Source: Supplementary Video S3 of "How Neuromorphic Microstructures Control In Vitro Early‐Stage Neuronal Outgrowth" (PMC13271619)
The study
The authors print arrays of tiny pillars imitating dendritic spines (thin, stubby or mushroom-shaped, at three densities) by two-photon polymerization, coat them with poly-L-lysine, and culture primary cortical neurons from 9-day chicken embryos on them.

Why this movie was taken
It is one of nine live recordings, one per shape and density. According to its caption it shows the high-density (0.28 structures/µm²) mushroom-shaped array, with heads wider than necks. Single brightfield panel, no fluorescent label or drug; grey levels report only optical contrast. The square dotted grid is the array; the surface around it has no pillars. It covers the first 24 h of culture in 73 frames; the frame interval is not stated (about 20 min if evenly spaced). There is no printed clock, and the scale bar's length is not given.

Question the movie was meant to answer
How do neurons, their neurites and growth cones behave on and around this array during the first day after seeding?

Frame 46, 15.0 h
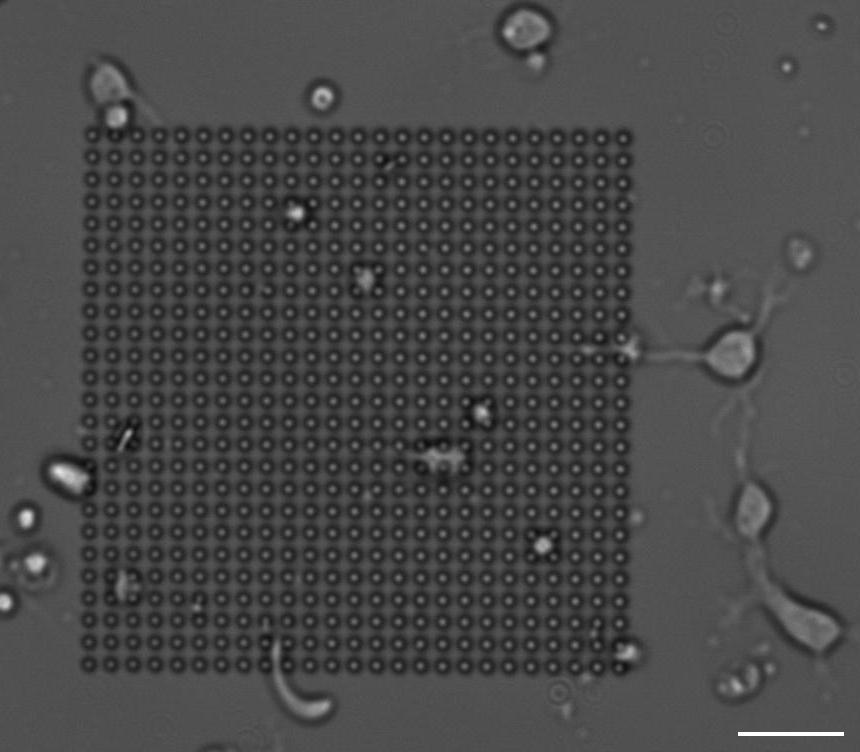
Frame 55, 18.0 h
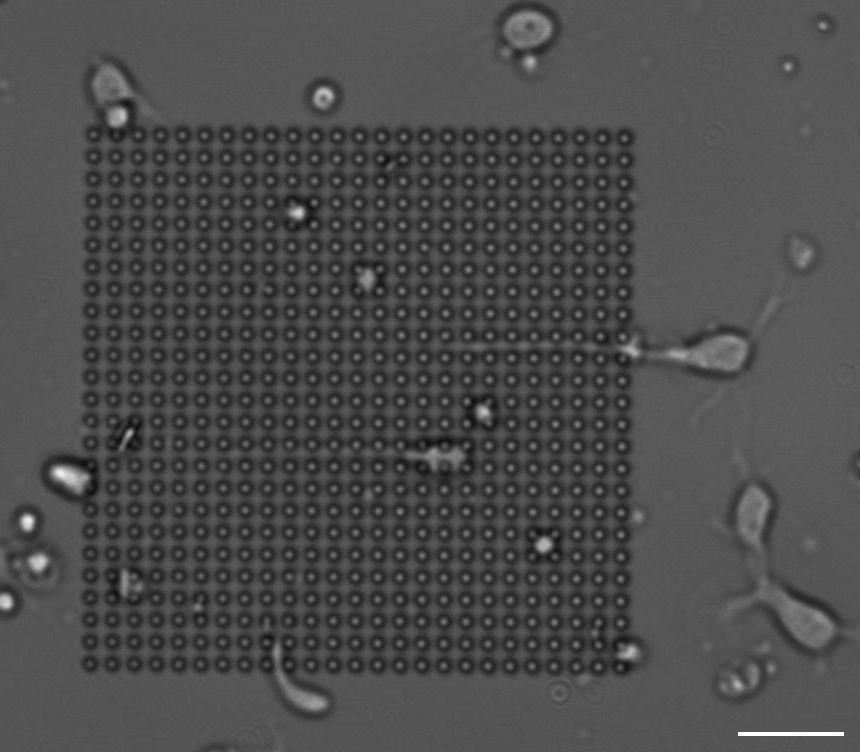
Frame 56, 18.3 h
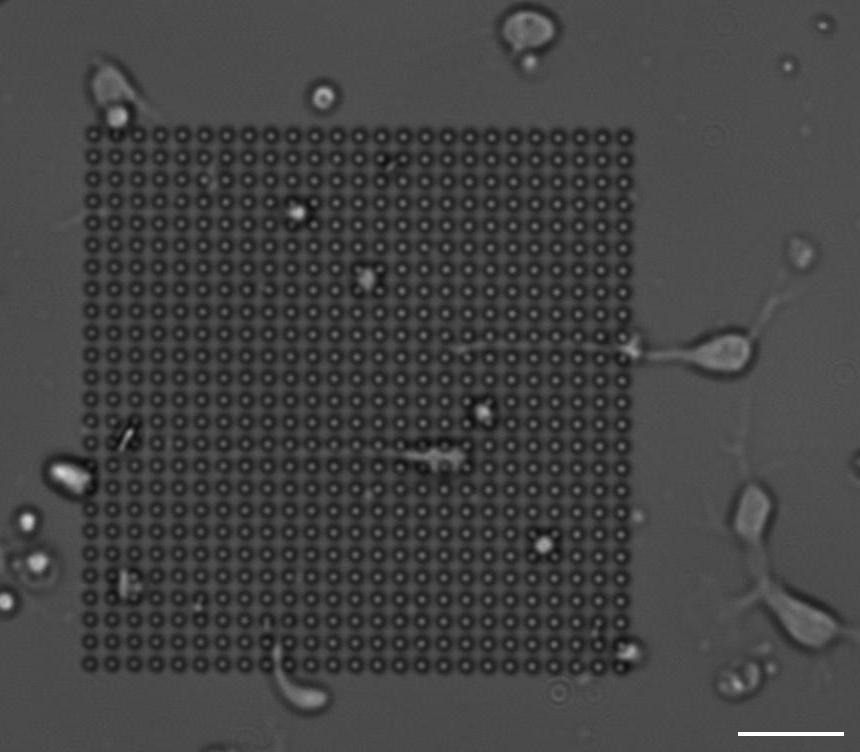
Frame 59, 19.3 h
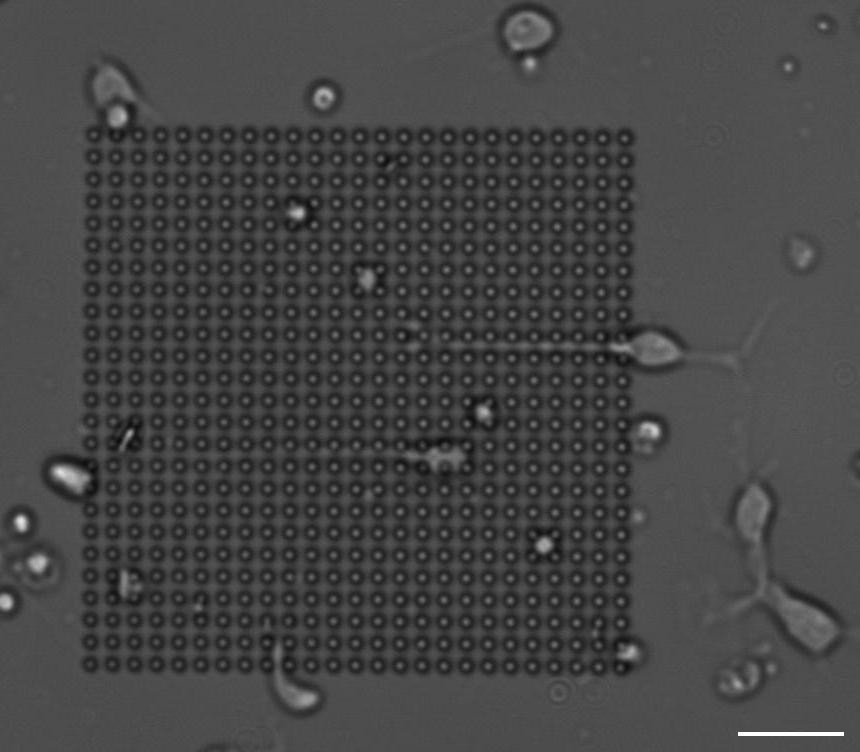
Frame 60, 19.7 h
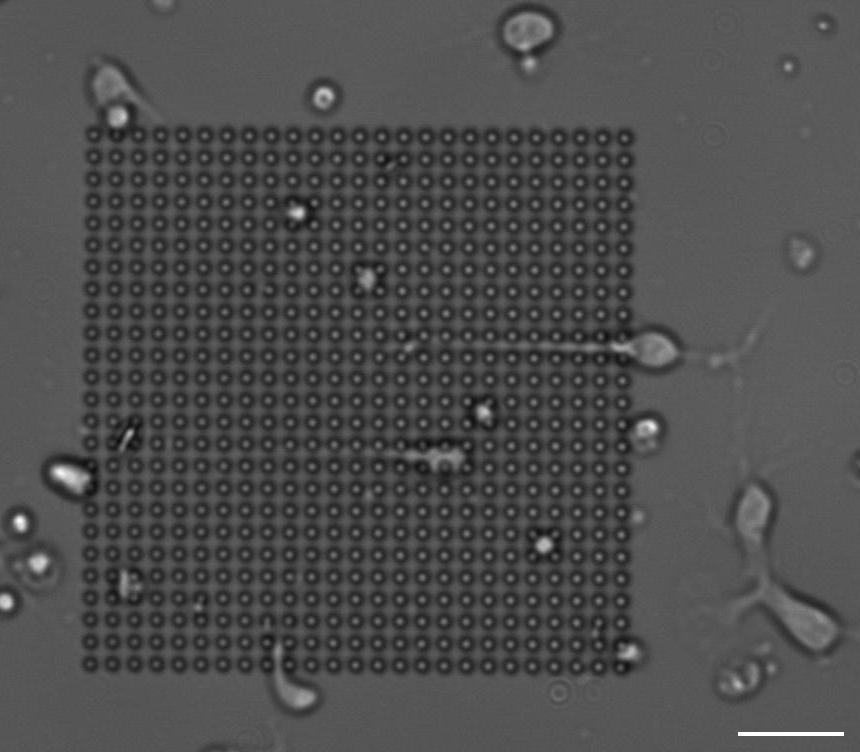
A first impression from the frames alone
Soma stretches with its rear held, then jumps to the array edge in one interval. Seen: the soma becomes an elongated teardrop by 19.0 h while its rear stays in place, after the neurite tip resumes advance; by 19.3 h the rear has released and the soma is compact beside the pillars. Established: migrating neurons use leading-process extension followed by saltatory soma movement. Inference: a neurite anchored in the pillar lane may have provided the traction. This differs from neurite outgrowth around a stationary soma, the behaviour the assay mainly addresses.

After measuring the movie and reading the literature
Nerve cell body jumps to pillar edge
In one young chick neuron whose longest branch had grown deep between micropillars, the cell body stretched and then slid about 9 micrometres to the pillar edge within one frame interval, leaving its rear branches behind; one neuron on bare surface in another movie made a similar jump, so pillars are not required.

The event is real, in one neuron. For about 17 h the upper neuron's soma sits on flat surface to the right of the mushroom-pillar array. Its left neurite enters a lane at about frames 44-45 and stalls some seven pillars in during frames 52-57. During that stall the soma begins to turn teardrop-shaped. At frame 58 the tip reads about 47 px further on (approximate, because the threshold varies with noise) and the soma is 69 px long, aspect ratio 2.5. One interval later the centroid is 52 px nearer the array, the rear 63 px nearer, and the soma is compact (40 px) at the first pillars, where it remains, apart from creeping back about 10 px at the end. At the 4 um pitch of Table S1 the step is about 9 um.

The rear did not simply release: the soma slid away from an attached trailing process whose Y-shaped end stays at the old site.

Artefacts do not explain it. Registration shifts are sub-pixel, no frames repeat, and 8 of 10 reference boxes moved no more than 0.3 px. A floating cell drifts towards the array, but mainly in the preceding interval.

Did the lane neurite pull the soma? That is untested: no force, myosin or cutting data exist and no jump rate could be measured. Evidence against a pillar requirement comes from Video S4, where one neuron on pillar-free surface, its process touching another cell, elongates and then moves 50 px, about 16 um, in one interval. A slower slide occurs in Video S9. Thus 1 of 2 jumps found, in 2 of 6 movies seen, involved no pillars. Within the main movie only 1 of 2 neurons with a lane neurite jumped, and only 1 of 3 tip-advance bouts was followed at once by a jump. Traction remains plausible, as do rear contraction and adhesion loss.

The passages of the source paper that I read do not describe it. Figure 2A(i) uses this very neuron, before the jump, to show neurite growth; text and captions cover neurites, growth cones and adhesion. Supplementary Fig. S6C, in the Word file, could not be viewed.

The biology is well known: neurons alternate leading-process extension with somal translocation, and extension-linked tension can trigger the latter; cultured cortical neurons move stepwise at tens of um/h. What remains new is only the setting: one soma that halted at a pillar edge while its neurite continued. I judge it an ordinary process, worth noting because a moving soma could confound neurite lengths measured from it.

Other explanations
1) Passive displacement by medium flow, about 4%. For: a floating cell lands at frame 57 and moves some 38 px towards the array by 58. Against: only about 5 px from 58 to 59; neighbours are still; motion is along the neurite axis with trailing process attached and stretching beforehand. 2) Stage drift, splice or focus artefact, about 1%: shift <0.3 px at 58, no duplicates, change persists. 3) Jump requires pillar anchoring, about 3%: contradicted by the one flat-surface jump in Video S4, though that process was anchored on another cell, so a need for some firm anchor is not excluded. 4) Release of a rear tether to the lower neighbour, about 4% as sole cause: the link was thick at frames 37-43 and thinner by 44-52, but fine processes still connect after the jump; may contribute.

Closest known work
Nearest: PMC11790904 (passages opened): migrating olfactory interneurons; leading-process extension raises membrane tension and triggers rear actomyosin contraction and somal translocation. Same: extension then jump. Differs: cell type, no pillars, mechanism tested. PMC7490296 (review, passages opened): saltatory migration, leading-process pull, soma adhesion loss, severing the leading process stops the soma; Brightfield sequence here is the same; no chick neurons on pillars. PMC2440755 (passages opened): neocortical neurons on fibres in culture move stepwise, mean 47-53 um/h; the net rate here, about 28 um/h or more, is within their range. PMC3062553 (search abstract only): adhesion release for soma translocation. Micropillar searches showed no soma-jump paper in the titles and openings returned. Left as new: only the setting, one chick cortical neuron whose soma stopped at a pillar edge while its neurite went on.

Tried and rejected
An automatic static-jump-static detector gave no hit on the known main-movie event and mostly merge/split errors elsewhere (an earlier version returned nothing; two opened movies, s006 and s008, were not run in the later version); discarded, no frequency claimed. Flow and drift tested and rejected. The bright stellate object at the array edge changes at frame 59 and a bright rod appears just inside the lane: debris pushed in, or neurite base, cannot be separated in brightfield.

